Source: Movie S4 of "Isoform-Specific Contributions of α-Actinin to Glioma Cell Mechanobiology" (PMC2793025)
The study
The authors use siRNA to lower either of two non-muscle isoforms of the actin-binding protein α-actinin (α-actinin-1 or α-actinin-4) in cultured U-373 MG human glioma cells, and examine cell structure, mechanics and motility. They also use drugs that target the pathway controlling myosin-based contractility.

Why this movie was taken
It belongs to the drug part of the motility experiments. The cells were transfected with non-targeting control siRNA (siCTL), so neither isoform is targeted, and exposed to 10 µM ML7, an inhibitor of myosin light chain kinase (MLCK); the methods give 1 hour with drug before imaging. Companion movies show untreated cells, α-actinin-depleted cells and cells given the ROCK inhibitor Y27632. Single-panel phase contrast, with no fluorescent marker; cells are on collagen-coated tissue culture plastic. Imaged at 10× magnification, one frame every 15 min, for at least 6 h (28 frames in the file). No clock or scale bar is visible in the frames checked.

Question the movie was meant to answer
How do the shape and random migration of control glioma cells appear while MLCK is inhibited?

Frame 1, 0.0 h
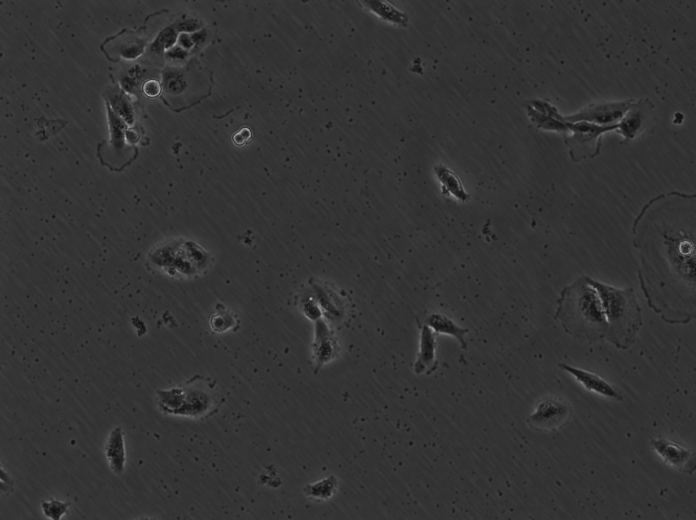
These U-373 MG glioma cells crawl by coupling two actin systems: polymerising actin pushes out a thin lamella that grips the collagen, while myosin II pulls on actin bundles crosslinked partly by α-actinin, tensing the body and retracting the rear. Myosin II works once its regulatory light chain is phosphorylated, by MLCK or through ROCK. In fibroblasts, MLCK acts mainly near the cell edge and ROCK on central stress fibres. Here α-actinin is left intact and ML7 inhibits MLCK, testing how much shape and migration depend on that branch, with ROCK probably still supplying some contractility.

About an hour into drug, the cells remain attached and varied in form, so adhesion and spreading persist. Some are compact spindles, while others hold broad, very thin lamellae with ruffled or thickened margins, including one enormous flattened cell at the field's edge. Several cells touch in small groups, but most have open substrate to explore. A phase-bright pair of equal, abutting round lobes is probably a cell finishing division, although two loosely attached cells could look the same; a single round cell by the upper cluster may be mitotic or detaching. Without an untreated comparison, none of these shapes can yet be credited to ML7, and one frame cannot show migration.

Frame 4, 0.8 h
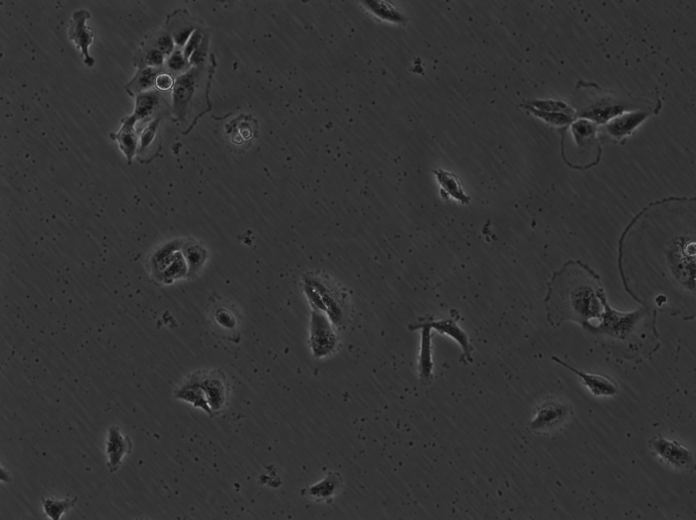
The glioma cells are protruding, retracting and migrating with MLCK inhibited, so ML7 has not stopped the motility cycle. A cell at the edge of the upper cluster drew its lamella into a crescent, broke away by 0.5 h and crawled clear, then narrowed into a polarised form. Breaking contact and shrinking the lamella both need force, probably from ROCK-driven or residual myosin II. Below it, a neighbour stayed broadly spread until 0.5 h, then drew in within 15 minutes, leaving spiky tips where adhesions probably held.

Rounded cells are also respreading: the paired lobes lost brightness and gained a thin shared skirt, which fits daughters reattaching after division, though the division itself was not seen. A small round cell within the cluster flattened into a spindle with a lamella. The larger round cell beside it stayed round.

The right-hand spindle now trails a thin process, perhaps a slowly retracting rear or new extension. Others, such as the isolated central spindle, barely moved, so motility varies widely between cells.

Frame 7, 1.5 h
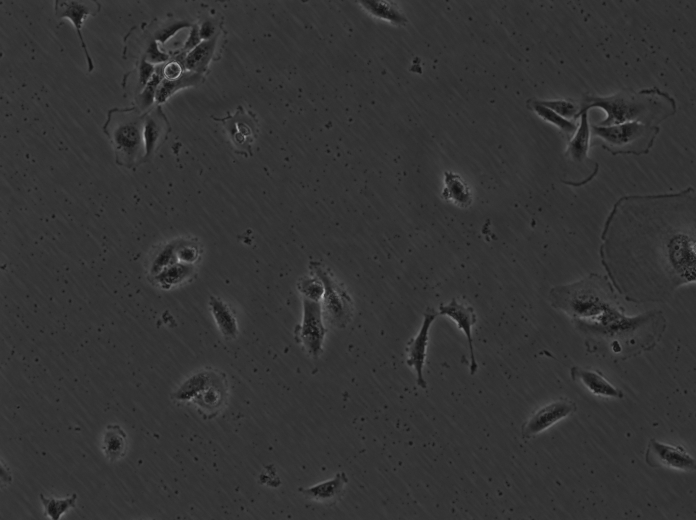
MLCK inhibition leaves both halves of the motility cycle running: protrusion is vigorous, while rear release varies between cells. At the base of the upper cluster, the cells that had drawn in to spiky tips respread, pushing small lamellae outward by 1.0 h and broad fans by 1.2 h, still spread at 1.5 h as their link to the cluster thinned. The cluster cell beside them lost its wide lamella within 15 minutes, so a lamella can be lost in one frame while its neighbour builds one.

The right-hand spindle's long process was gone by 1.2 h, leaving a fragment on the substrate and the body almost stationary. That favours a retracting tail, probably pulled in by ROCK-driven or residual myosin tension. By contrast, the cell nearest the upper left corner advanced while its rear tip stayed anchored, drawing out a thin tail. This could reflect weakened contraction or ordinary delay before release.

The giant cell's margin advanced. The paired lobes remain refractile and abutting, so incomplete respreading leaves the daughter-cell interpretation uncertain.

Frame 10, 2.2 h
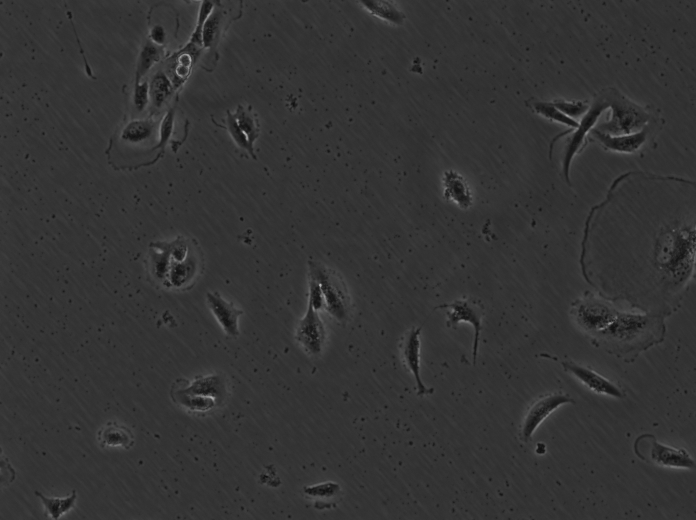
Cell division proceeds with MLCK inhibited: the persistent round cell in the upper cluster was mitotic, not detaching, because between 1.5 and 1.8 h it became two equal, irregularly outlined round cells, which abutted by 2.0 h. Cleavage furrows need active myosin II, whose light chain other kinases, including ROCK and citron kinase, can phosphorylate, so one of these probably suffices here. The earlier paired lobes have flattened into a darker, tapered pair with a bright seam, strengthening their reading as daughters.

Lamellae still cycle. The left cell below the cluster collapsed to spikes by 1.8 h, then rebuilt a broad fan by 2.2 h; a cell in the right-hand group lost its fan, regrew one by 2.0 h, then narrowed to a curved point.

Rear release remains uneven. The upper-left cell left the field while its anchored tail stretched thinner, fitting weak rear contraction, whereas the arched central pair snapped their bridge between 2.0 and 2.2 h.

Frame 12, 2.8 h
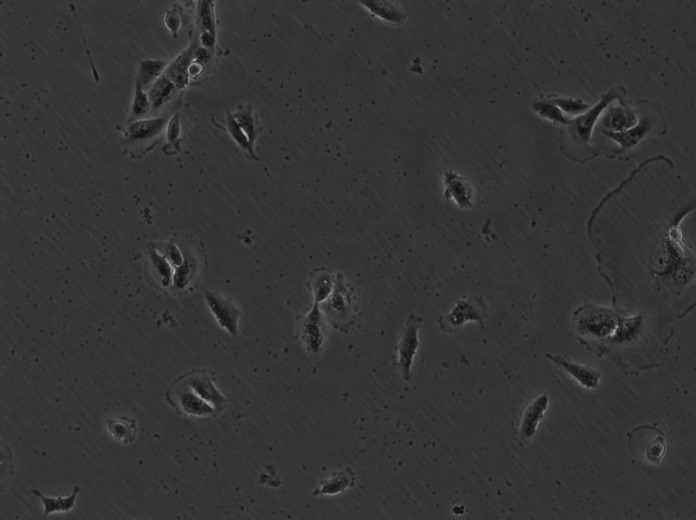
Several glioma cells release and recoil their trailing processes within one 15-minute interval, so MLCK inhibition has not abolished rear retraction. The cell left by the snapped central bridge lost its long tail by 2.5 h, then spread a thin lamella by 2.8 h. In the right-hand group, the long curved cell pulled its tail into a short, ruffled end, then built a broad fan where the tail had been. Such recoil probably combines elastic tension with residual, perhaps ROCK-driven, myosin force, and may free membrane and actin for new protrusion. The upper-left tail stays anchored, so local adhesion probably matters too; its persistence alone is weak evidence for reduced contraction.

The giant cell advances its upper margin while its lower left edge draws in, showing local control of protrusion and retraction. The lower-right cell rounded its body by 2.5 h but kept a thin circular lamella, so it has not detached. Only one round body remains conspicuous at the division site; its sister may have flattened.

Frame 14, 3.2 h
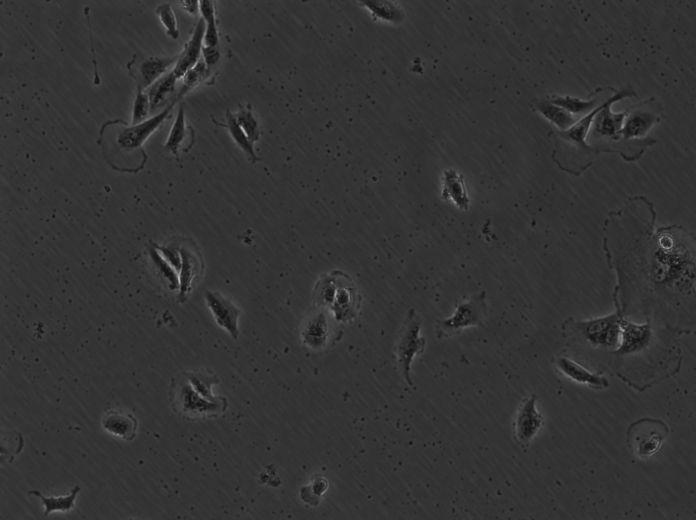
With MLCK inhibited, the glioma cells can build a lamella fast. The left cell below the upper cluster narrowed to a small ruffled tip by 3.0 h, then pushed out a broad fan within 15 minutes while its rear stretched as a tail toward the cluster. Actin assembly there probably needs little MLCK activity, if the drug blocked the kinase well.

The giant cell drew in its upper margin, and the thick dark rim became thinner and irregular. Residual, perhaps ROCK-driven, myosin force or lost adhesion could cause this. The flattened pair of cells touching the giant cell extended their lamella away from it as their upper border became concave.

Rear release continues: the central trio's lower cell kept a thin link at 3.0 h, then lost it and rounded by 3.2 h, and the right-hand spindle exchanged its trailing process for a pointed tip opposite, suggesting repolarisation. The division site's last bright body lost its brightness by 3.0 h but kept a round outline and showed a ring-like edge again by 3.2 h, so this daughter probably sank or loosened without truly spreading. The bottom cell compacted, but one frame cannot distinguish contraction from mitotic entry.

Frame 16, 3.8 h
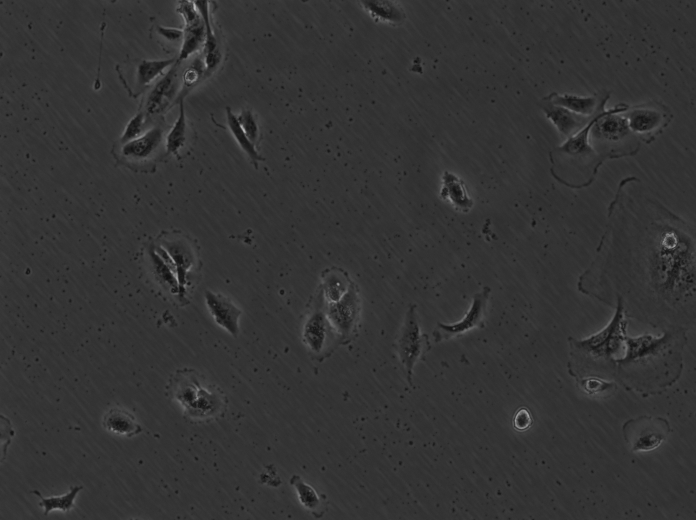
Under MLCK inhibition, one glioma cell could still round up completely within 15 minutes. The spindle left of the circular-lamella cell was spread at 3.5 h but a smooth, refractile oval by 3.8 h. In many cells, mitotic rounding combines ROCK-driven cortical myosin with osmotic pressure, so this is probably mitotic entry, though detachment is possible. In the upper cluster, the round body left at the division site brightened again; it can be followed there from frame to frame, so it is probably the daughter that has not spread rather than a new object. The right-hand spindle shortened and brightened after the advancing lamella of the pair beside the giant cell reached it; contact may have weakened its adhesion, but coincidence is possible.

The bottom cell re-elongated without dividing, so its compaction was probably contraction rather than mitotic entry. The left cell below the cluster lost its stretched tail by 3.5 h, and its fan shrank as its body moved back beside its neighbours.

The giant cell reversed its upper withdrawal, filling the cleft by 3.5 h, then extended its lower-left margin toward the pair. The central trio flattened and respread. The upper-left tail still holds, and its thread swung round where it runs out of the field, so the departed cell is probably still attached and pulling.

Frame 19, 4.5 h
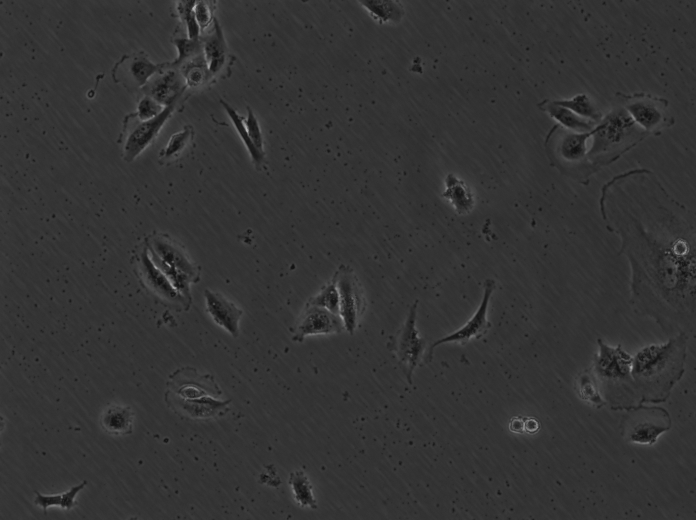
Cytokinesis proceeds again under MLCK inhibition: the oval cell I called probably mitotic became a smooth sphere by 4.0 h and two equal round daughters by 4.5 h, which rules out simple detachment. It took about 45 minutes from first looking rounded, so cortical rounding and furrowing still work, probably because ROCK or citron kinase sustains myosin II phosphorylation. In HeLa cells, 10 µM ML-7 likewise left phosphorylated light chain at the contractile ring, while a ROCK inhibitor reduced it (PMC3737224).

The giant cell gave up its lower-left lamella, which drew back stepwise from 4.0 h, while an arc of its upper-left rim remained extended. Retraction is therefore set locally, perhaps by where adhesions hold. The pair beside the giant cell lost its upward spike and advanced the opposite lamella until it met the circular-lamella cell.

The upper-left tail's thread still ran out of the field at 4.0 h, but had a free end by 4.2 h, and the stretch between its bead and the anchored bulb shortened by about two thirds by 4.5 h. Adhesion at the bulb thus outlasted the link to the cell. Recoil over many minutes suggests viscoelastic drag or weak tension. Below the upper cluster, one cell collapsed its fan and elongated, while its neighbour broke its link between 4.2 and 4.5 h.

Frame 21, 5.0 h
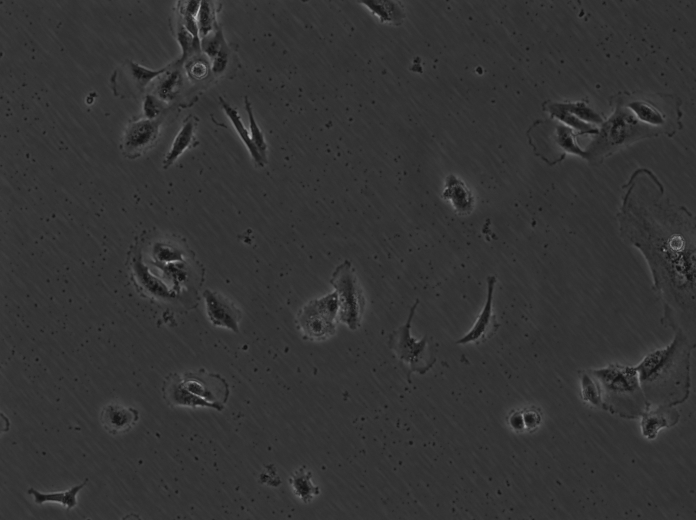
The newly divided daughters re-enter interphase spreading with MLCK inhibited: still round and refractile at 4.8 h, they flattened within 15 minutes into two dark bodies with a thin shared skirt and a bright seam. The first paired lobes looked the same as they flattened, which strengthens their reading as daughters.

Rear release also remains fast. The arched central cell lost its long trailing process by 4.8 h and shortened, probably through stored tension plus residual, perhaps ROCK-driven, myosin force. Its neighbour then built a lamella at its base. In the central trio, the lower cell lost its pointed corner, then spread into a rounded sheet.

The giant cell's border below its upper lobe had become a smooth concave arc by 4.8 h, suggesting tension between remaining anchors, and its upper-left rim finally drew inward by 5.0 h, leaving a narrow lobe. The circular-lamella cell lost most of its lamella after the sheet of the pair beside the giant cell reached it. Contact inhibition could explain this, though overlap may hide part of its edge.

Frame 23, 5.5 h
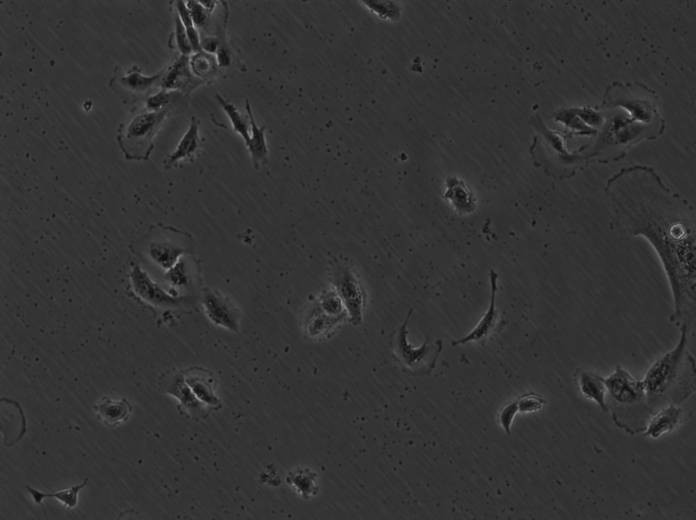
The newborn daughters begin to take on separate shapes with MLCK inhibited. By 5.2 h their abutting faces had swung apart into a V, and by 5.5 h one was a tapered spindle and the other a ruffled oval, still touching at one end. That contact may mark an unsevered midbody bridge, though ordinary adhesion would look the same here.

The giant cell reversed its recent withdrawal, pushing its narrow upper lobe into a broad fan while the border below became a longer, sharper concave arc. Actin-driven protrusion and tension between anchors therefore coexist in one cell, the latter probably maintained by ROCK-driven or residual myosin.

The bottom-left cell kept both ends attached as its middle thinned to a thread by 5.5 h, so here rear release lags behind movement of the body. Elsewhere lamellae regrew: the lower-left cell of the right-hand group rebuilt its fan, and the lowest cell of the upper cluster spread away from its neighbours.

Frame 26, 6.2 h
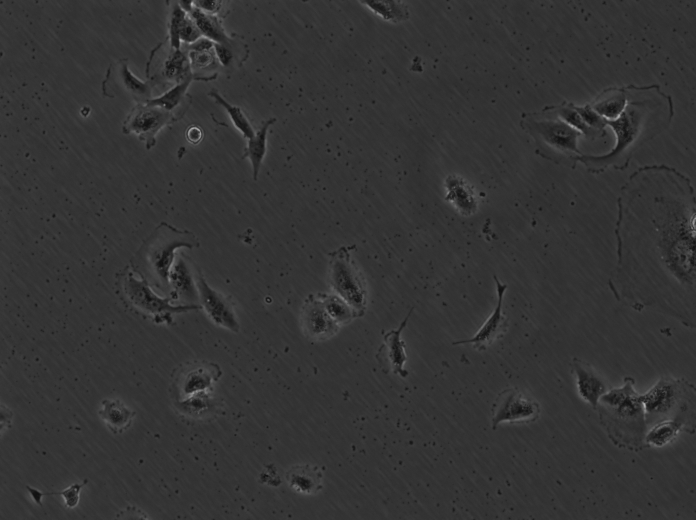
The giant cell switches its tense concave border into a protrusive front while MLCK is inhibited. By 5.8 h a thin lamella with a dark rim had emerged along the former arc, and by 6.0 h it bulged well outward as the upper fan shrank and reformed. The rim then thinned and broke up by 6.2 h. Losing an anchor or local tension probably let Arp2/3-driven actin assembly take over, again without much need for MLCK.

Contraction persists elsewhere. The separate cell below the upper cluster was elongated at 6.0 h but a small refractile sphere by 6.2 h, leaving a fragment behind; mitotic entry and detachment both remain possible. The central crescent cell collapsed its lamella into a spindle.

The newborn daughters' V closed by 6.0 h, and by 6.2 h they formed one triangular outline. Overlap is likely, but fusion back through an unsevered bridge cannot be excluded. The bottom-left cell's thread still holds.

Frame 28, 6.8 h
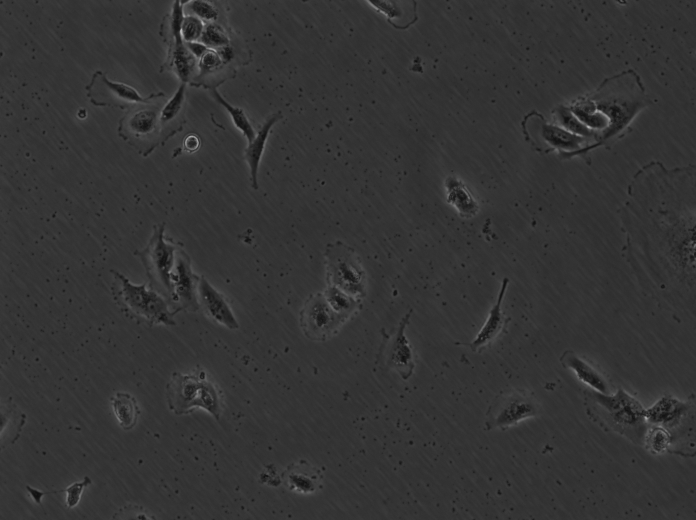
Contraction and protrusion stay coupled in these MLCK-inhibited glioma cells to the end of the movie. The right-hand group closed the gap between its cells: its lower margin pulled into a taut straight edge by 6.5 h, and the bodies lay packed side by side by 6.8 h. Its broad right-hand fan narrowed as a smaller curved lamella grew out at the opposite end, so the group drew together without ceasing to protrude. Actin-bundle tension from residual, perhaps ROCK-driven, myosin probably supplied the pull.

Polarity also persists. The cell left of the upper cluster narrowed behind a leading lamella, its thin tail pointing back toward its neighbours. In the left-central group, the arched cell held its broad fan at 6.5 h, then lost it within 15 minutes.

The giant cell's new front bulged further at one corner at 6.5 h while its lower part already drew in, then receded and lost its dark rim. The newborn daughters still share one outline, so lasting overlap or fusion remains open. The small refractile sphere has not divided, leaving its fate unresolved. ML7 evidently does not stop migration, but any slowing needs the untreated comparison.

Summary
Glioma cells migrate by balancing actin-driven lamella extension, adhesion to collagen, and myosin II tension that gathers the body and releases the rear. With MLCK inhibited and α-actinin intact, that cycle kept running for 6.8 h. Lamellae collapsed and regrew repeatedly, sometimes within 15 minutes, as below the upper cluster (3.0–3.2 h) and in the giant cell, whose concave border became a protrusive front (5.8–6.0 h). Many tails detached quickly (2.2–2.5 h, 4.8 h). Others lagged: the upper-left tail's thread parted only by 4.2 h and recoiled over the next half hour, and the bottom-left cell's thread still held at 6.8 h.

Division continued too. A round cluster cell gave two round cells at 1.8 h, and an oval cell rounded at 3.8 h, divided by 4.5 h and flattened at 5.0 h. Residual myosin II activity, probably through ROCK or citron kinase, could supply the force; in HeLa cells the same ML-7 dose left phosphorylated light chain at the contractile ring (PMC3737224). Cells ranged from spindles to broad sheets throughout, and net travel varied: some moved away, while the isolated central spindle barely shifted.

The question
The movie answers this partly. It shows clearly that control cells exposed to ML7 remain spread, varied in shape, polarised and motile: compare 0.0, 2.2, 3.8, 5.0 and 6.8 h. Migration is uneven, with much lamellar activity yielding little displacement in several cells (the central spindle at all five times). Cells leaving contacts (0.5 h) and releasing tails (2.5 h) show that translocation and retraction persist.

Alone, it cannot show whether ML7 altered speed, persistence or shape. In the untreated control companion, cells tracked the same way moved roughly 1.5 to 2 times as far over two hours, so slowing is plausible, but each condition is one field with about a dozen cells and different crowding. In the Y27632 companion, cells drew out long, branched tails by 2.2 h that were widespread through 6.8 h; such tails are few here, which fits ROCK doing most of the rear release. Nothing here shows how completely MLCK was blocked. A tumour line with very little MLCK did not respond to ML-7 at all (PMC6934852), so a scarce target is another explanation. Replicate tracks and phospho-light-chain measurements are needed.

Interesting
First, the newborn daughters separated into a V (5.2–5.5 h), then shared one outline (6.2–6.8 h). This could be overlap, or fusion through an unsevered bridge producing a binucleate cell. Confidence in fusion is low. Nuclear and membrane labels, with longer imaging in ML7 and vehicle, would decide.

Second, the bottom-left cell stretched into two bodies joined by a thread (5.5–6.8 h). Adhesion outlasting rear contraction could pinch off a fragment, as the upper-left tail became by 4.2 h. The thread is clear, but a link to ML7 is a guess. Labelled nuclei and paxillin, plus counts of such threads with and without drug and on different collagen densities, would test it.

Third, the round body in the upper cluster can be followed back to the division there: one daughter dimmed at 3.0 h, kept its round outline, brightened at 3.8 h and was still round at 6.8 h, whereas the later division's daughters flattened by 5.0 h. It may be resting on its neighbours, dying, or being taken into one of them; mitosis can trigger such engulfment in epithelial cells, and it needs ROCK-driven contraction (PMC5505699). Confidence is moderate that it is the daughter, low for engulfment. Histone, membrane and caspase reporters with confocal sections would distinguish these.

